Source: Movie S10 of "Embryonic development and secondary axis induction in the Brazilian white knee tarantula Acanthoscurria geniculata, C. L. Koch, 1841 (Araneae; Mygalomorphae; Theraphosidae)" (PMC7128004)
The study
The author describes the embryonic development of this mygalomorph spider in fixed and live embryos, stages it against other spider species, and tests whether the embryos can be used for tissue grafting and bead insertion. Time-lapse recordings of embryos from this spider group had not been available before.

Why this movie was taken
It is part of the basic description of normal development and covers the later part, starting at embryonic stage 9. One embryo is seen from the top in a single panel. No genetic or experimental treatment is mentioned. No fluorescent marker is described; the image is greyscale and grey levels do not report a specific molecule. For live imaging, embryos were glued to a membrane, covered with oil and filmed on a Zeiss AxioZoom.V16 at about 25 °C (± 2 °C). The printed clock runs from 0 to 13830 min; with 462 frames this is about 30 min per frame (calculated). No scale bar is visible in the first and last frames.

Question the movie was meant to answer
How do the shape, surface features and movements of the embryo change from stage 9 onwards, and when?

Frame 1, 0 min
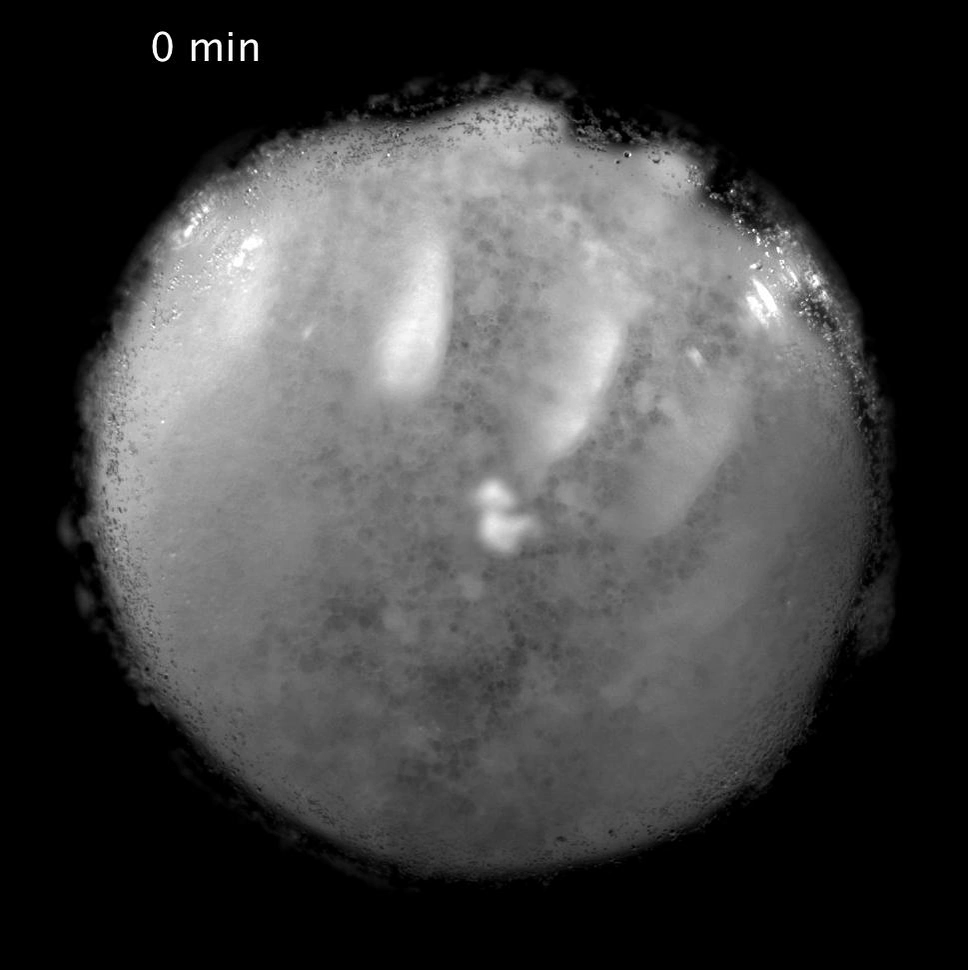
This is a spider embryo building its body as a sheet of cells, the germ band, wrapped over a large ball of yolk. The yolk feeds development and serves as the surface over which the tissue moves. In spiders generally, the germ band at about this stage carries outgrowing limb buds at the front and segments of the future abdomen behind. Its left and right halves then separate along the ventral midline and slide around the yolk (inversion), before dorsal closure encloses the yolk. This movie follows an untreated tarantula embryo to establish how and when such changes occur in this group.

At the start, the embryo is still nearly spherical and yolk-dominated, with coarse, granular yolk showing through a thin surface layer over much of the visible side. Thicker, opaque tissue scatters more light: two elongated, smooth, blunt-ended lobes reach from one margin over the yolk, flanked by broader, fainter ridges. They are probably limb buds already lengthening, although dorsally extending segmental tissue would look similar, and one frame cannot settle the orientation. The compact bright cluster near the lobe tips is unidentified; it could be a clump of cells or material on the surface. Whether it moves with the tissue will help decide.

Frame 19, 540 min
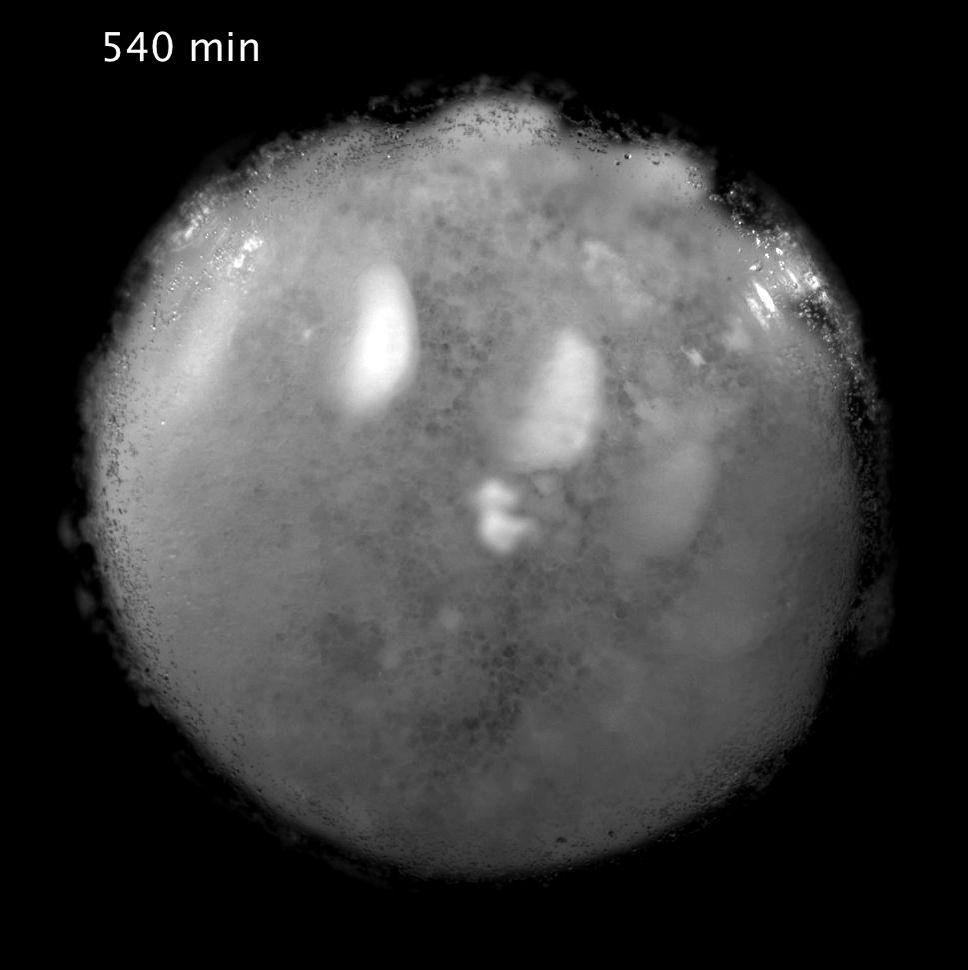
The germ band is probably starting to part along its midline while its serial lobes shorten and thicken. Over these nine hours the two bright lobes change from tapering strips into ovals: each loses roughly a tenth of its length and widens, and the second grows in visible area, so this is not simple condensation. The ends nearest the margin draw back most. At the start, pale bands run on from both lobes toward the tissue at that margin, as if each segment still crossed to a partner there; by about 360 min these bands are broken and the first lobe stands clearly apart, with granular yolk between.

That is what inversion would look like at its onset. In this species the halves of the germ band split around a thin sheet of ectoderm, the ventral sulcus (PMC10746769). The whole sheet tilting away from the margin would look similar, because the lobes and the fainter ridge all drift slightly the same way.

Cells may be packing and piling up in each lobe, making it more opaque, as in early limb buds; tissue tilting toward the viewer would also brighten it. The lobes' identity remains open.

The bright cluster stays put as the lobes move, so it is not part of the moving tissue.

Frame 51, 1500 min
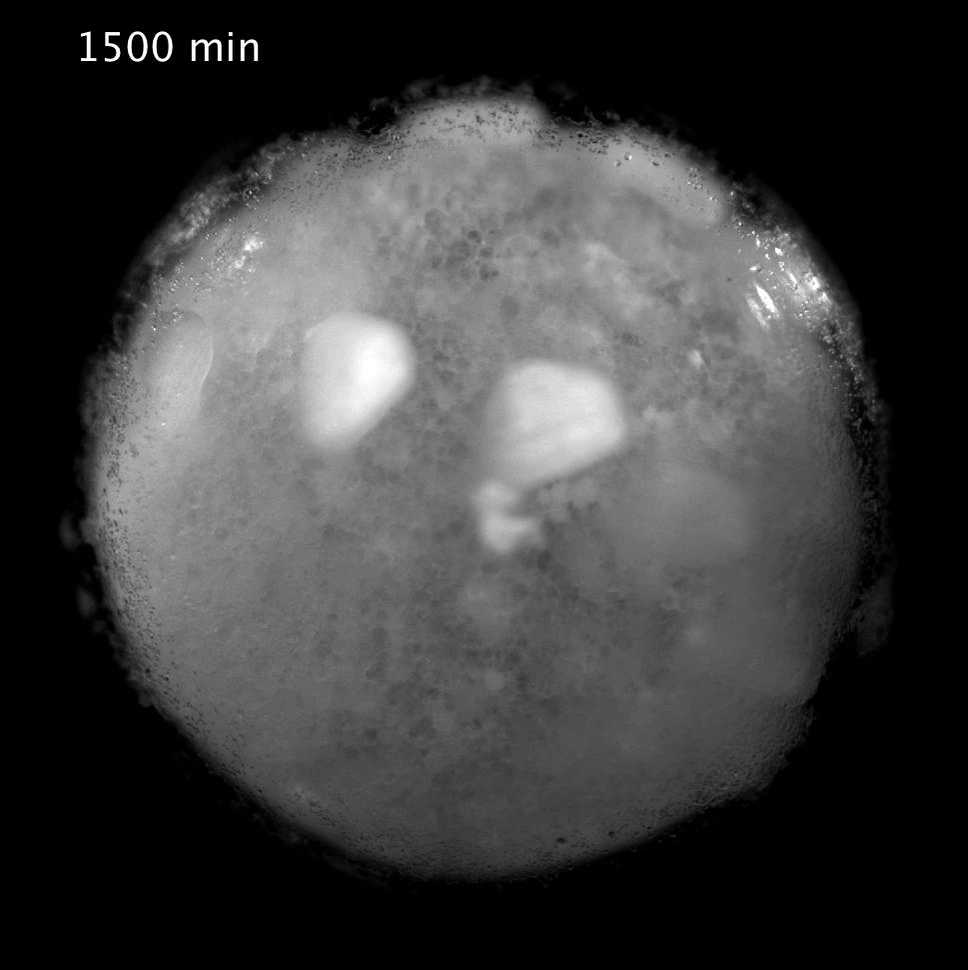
The embryo is enlarging its serial lobes while the two sides of the germ band probably move apart. Over these 16 hours the two bright lobes broaden along the row from narrow ovals into wide, blunt, roughly four-sided blocks. They shorten slightly, yet their visible area grows. The second lobe widens noticeably by about 1020 min, the first mostly after about 1170 min. The fainter neighbour beyond them also widens, and a lobe near the margin on the other side gains a sharp outline, so the change is shared along the series.

The lobes along the upper edge sharpen too and probably belong to the facing row. Between them and the first bright lobe, the gap widens by roughly a third in this interval, and coarse yolk granules now lie exposed across it. This fits the early phase of inversion, with the ventral sulcus widening between the halves; the germ band tipping away from that edge could contribute.

Cell division and rearrangement within each unit probably enlarge the lobes, but rolling into view could look the same. A shallow crease crosses the second lobe, perhaps a fold or an early subdivision. Limb buds on segments carried apart now fit best, though no limb-like shape is visible yet.

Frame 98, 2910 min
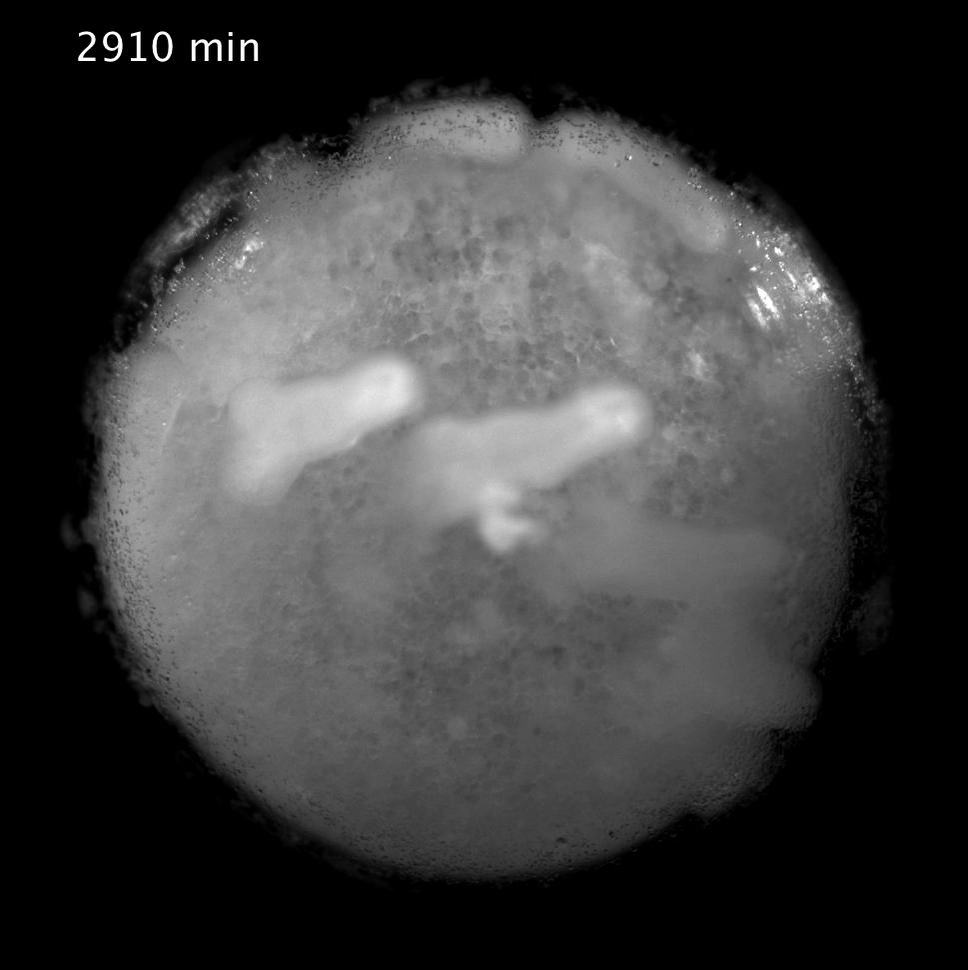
The serial lobes are reshaping into long units with a distinct base and tip. Over about 23 hours each of the two bright lobes goes steadily from a wedge to an extended, waisted form. One end stays broad while the other narrows into a rounded, bright tip. The tips barely advance, so most of the lengthening comes from the broad ends drawing away. The fainter neighbour elongates too, the lobes at the egg's upper edge extend until only a notch separates two of them, and another bulges beyond the outline on the opposite side.

This strengthens the limb reading: tapering, raised, repeated outgrowths fit growing appendages. Proliferation along a base-to-tip axis with cell rearrangement probably drives it. The bases also recede from the facing row, as they would if each half of the germ band kept sliding outward in inversion and the limbs lengthened enough to hold their tips in place. Limbs tilting into side view could contribute.

The second lobe's crease is gone, so it was not a lasting subdivision. The cluster still has not moved, although the second lobe now reaches it.

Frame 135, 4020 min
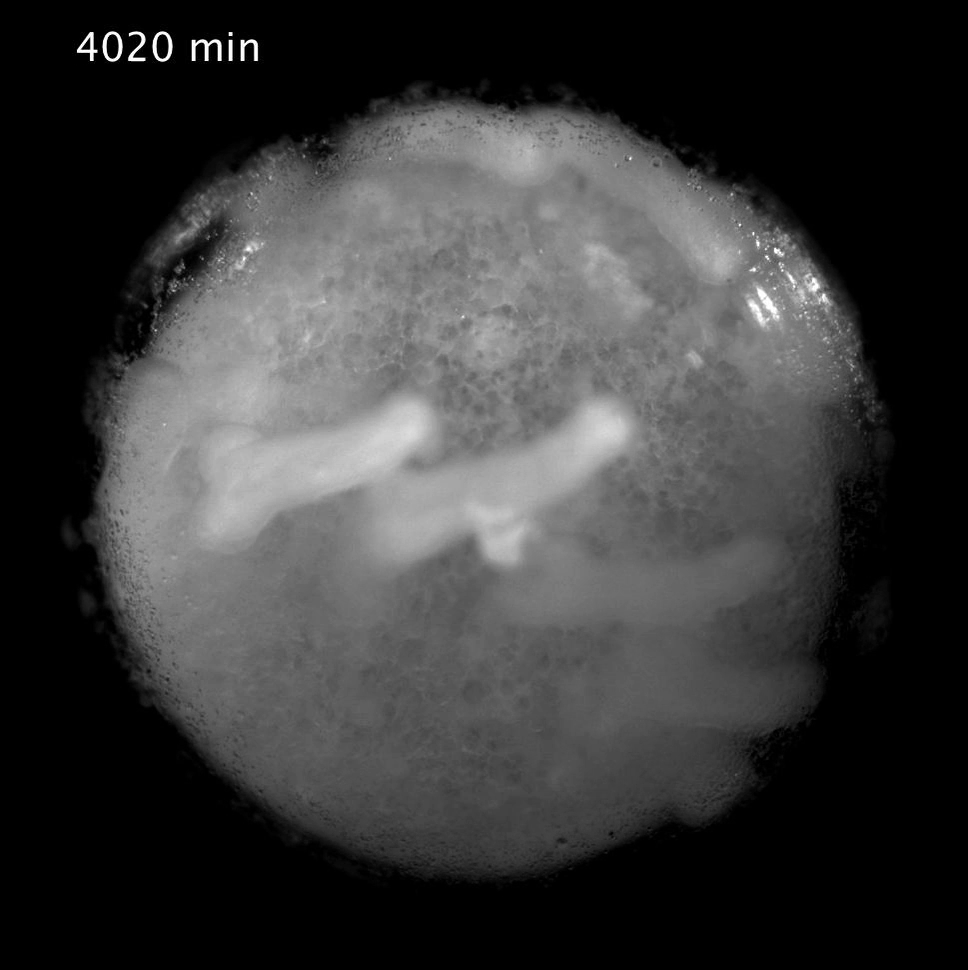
The embryo is extending its serial outgrowths into slender, limb-like appendages, which strengthens the limb reading. Over about 18 hours, the two bright outgrowths lengthen steadily and their shafts narrow, while their tips stay rounded. The first limb's tip advances until it lies beside the base of the second. The second limb's tip holds nearly still as its base recedes, so outgrowth is probably combined with the germ band carrying the bases outward. Proliferation and cell rearrangement along the limb axis would fit the narrowing, though tilting could add to the apparent length.

The fainter third limb lengthens too, ending in an upturned, rounded tip, and the limbs along the upper edge extend inward until their notch closes. With limbs now on both sides of a yolk-filled gap and their tips facing across it, opposing limb rows in inversion are the likeliest arrangement, although the ventral midline itself is not visible.

Only near the end, after about 3900 min, does the bright cluster shift slightly and change shape where the second limb meets it; the limb may be displacing it.

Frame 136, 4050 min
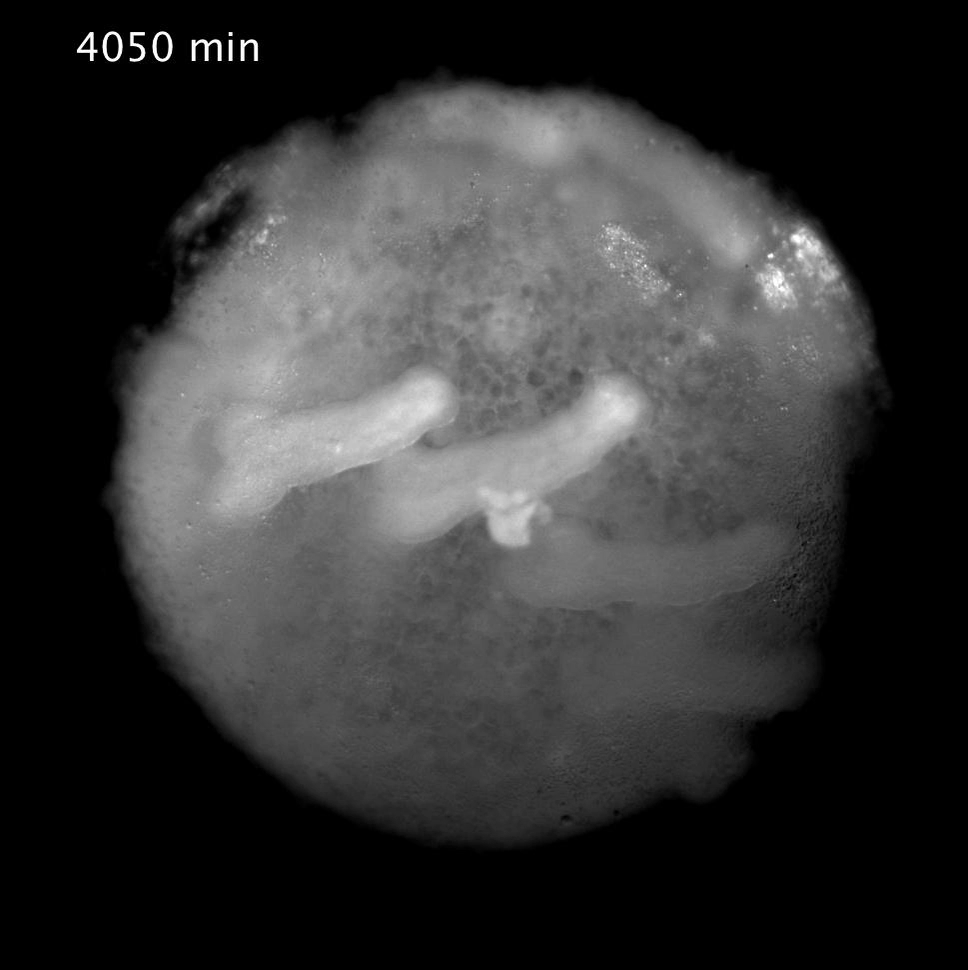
The embryo shows no clear developmental step in these 30 minutes. Its limbs, the bright cluster and the egg outline all shift together in nearly the same direction, while limb lengths and the spacing between tips hardly change. Limb growth or germ-band movement would change positions relative to the yolk and egg margin, so the whole egg was probably displaced. The focus changed at the same time, so the crisper limb borders and newly grainy surface patches should not be read as sudden differentiation.

The sharper view does support the limb reading. The first two limbs are distinct, rounded cylinders overlying the yolk, with the first tip still beside the second limb's base. The third limb's edge is gently undulating, which might be early subdivision into leg segments, but I see no definite joints and folding of its surface could look the same. The cluster remains against the second limb, so this jump adds nothing to the idea that the limb displaces it.

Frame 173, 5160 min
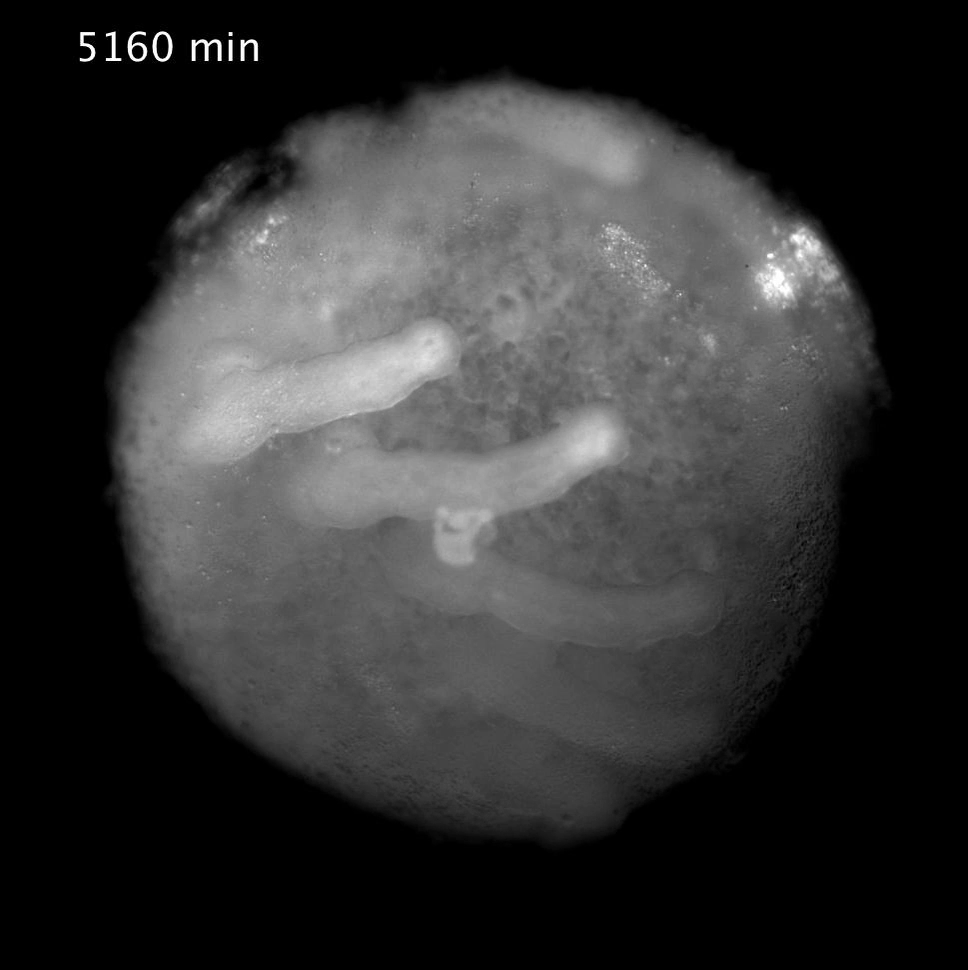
The embryo is turning beneath its coverings while its limbs rearrange and keep lengthening. Over about 18 hours, mostly after 4620 min, the first limb shifts toward the upper edge, the limbs along that edge slide right, one passing out of view, and the third limb and its fainter neighbour slide left. The speckled surface patches stay put, so this is not another displacement of the whole egg. All three visible limbs tilt the same way, as expected if the body rotates.

Rotation alone does not explain everything: the gap between the first and second limbs widens, and the second lengthens mainly because its base recedes. Growth and germ-band movement probably add to the turn. The opposing shifts could also reflect inversion, but no ventral midline is visible.

The first two limbs now show gently scalloped edges and rounded tips, probably early leg segmentation, although no joints are definite. The cluster travels with the second limb, so it is probably in contact with it or caught on it.

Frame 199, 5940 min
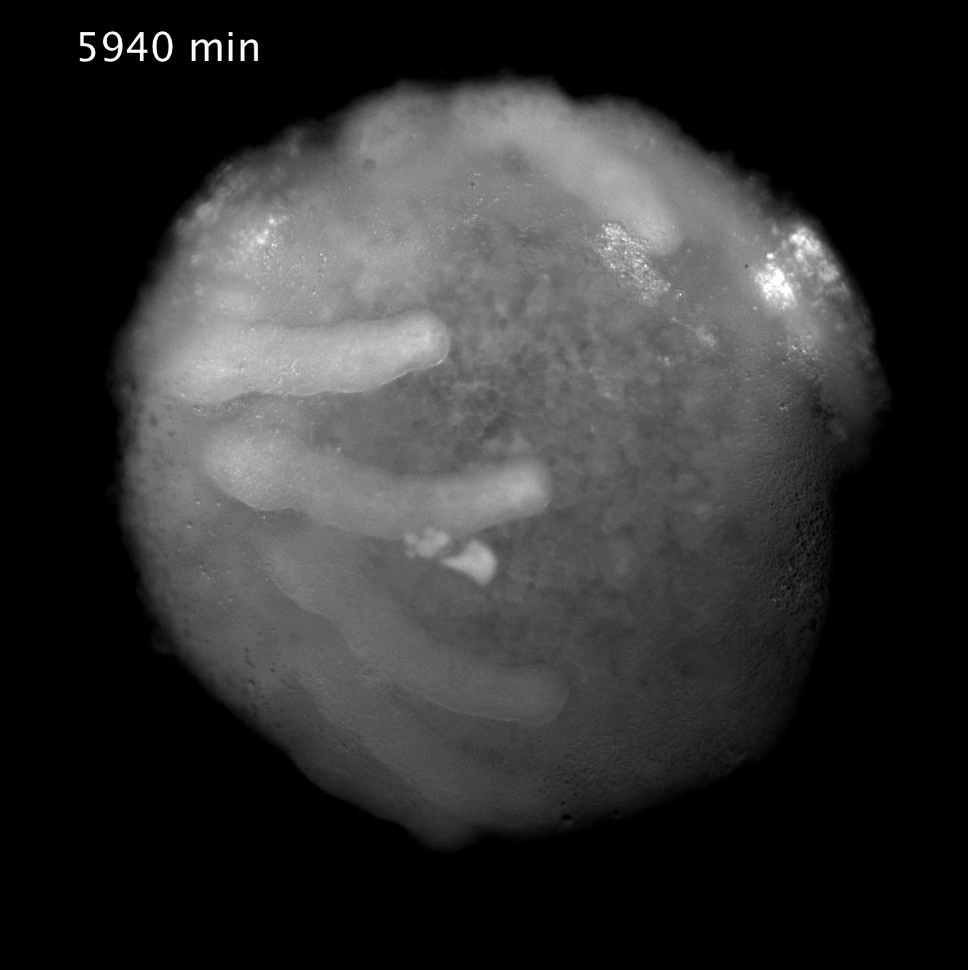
The embryo keeps turning beneath its coverings, carrying the limbs as a group. Over these 13 hours the first three limbs swing clockwise by similar amounts, the upper limb slides right and inward, and the lower limbs sweep left, while the speckled surface patches stay put. One rotation accounts for most of this, so the opposing shifts I earlier linked to possible inversion are weak evidence for it.

The fit is not exact: the third limb travels furthest, bringing the next limb more clearly into view. The turn therefore probably includes tipping over the yolk, or germ-band movement adds to it. Muscle twitching would look jerky, whereas this is gradual; a shifting balance of tissue and yolk could drive it, but that is a guess.

The first three limbs barely lengthen, so growth contributes less here than before. Their outlines stay gently scalloped without definite joints. The cluster pulls apart into a small knot beside the second limb and a larger lump, suggesting loose, deformable material dragged by the moving limb.

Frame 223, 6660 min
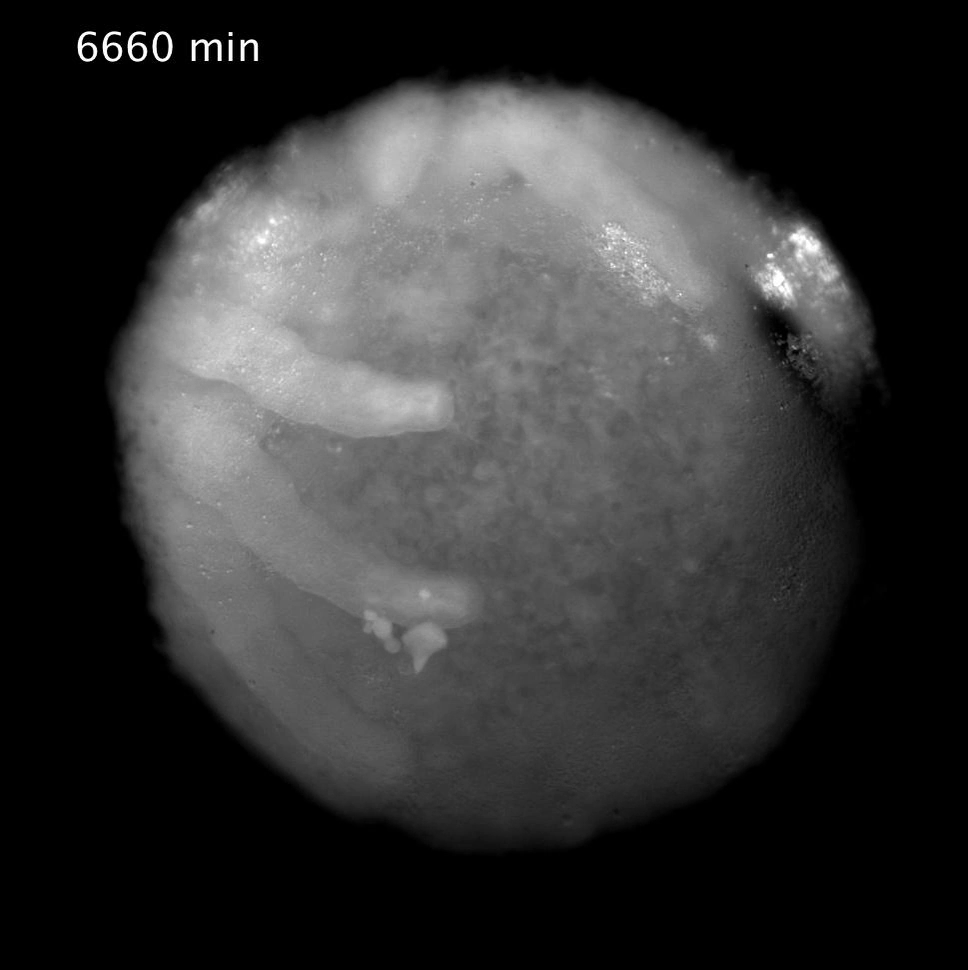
The embryo's two sets of limbs are moving apart, which one simple turn of the body cannot explain. Over 12 hours the tips of the left limbs sweep steadily down, the second and third also outward, and the third now lies near the margin with its lower neighbour lost from view. The upper limb's tip slides the opposite way, down and right. The tip-to-tip gap between it and the second limb grows by roughly a third, exposing more yolk.

I was therefore too quick to discount inversion: if these are opposing limb rows, their parting fits the two germ-band halves sliding around the yolk. The body tipping toward the viewer could add to the spread, and the ventral midline is still not identifiable.

A short, stout outgrowth also extends into view between the two sets, possibly a head appendage. The first limb barely lengthens, so transport of whole limbs outweighs outgrowth here. The cluster again travels with the second limb, supporting contact.

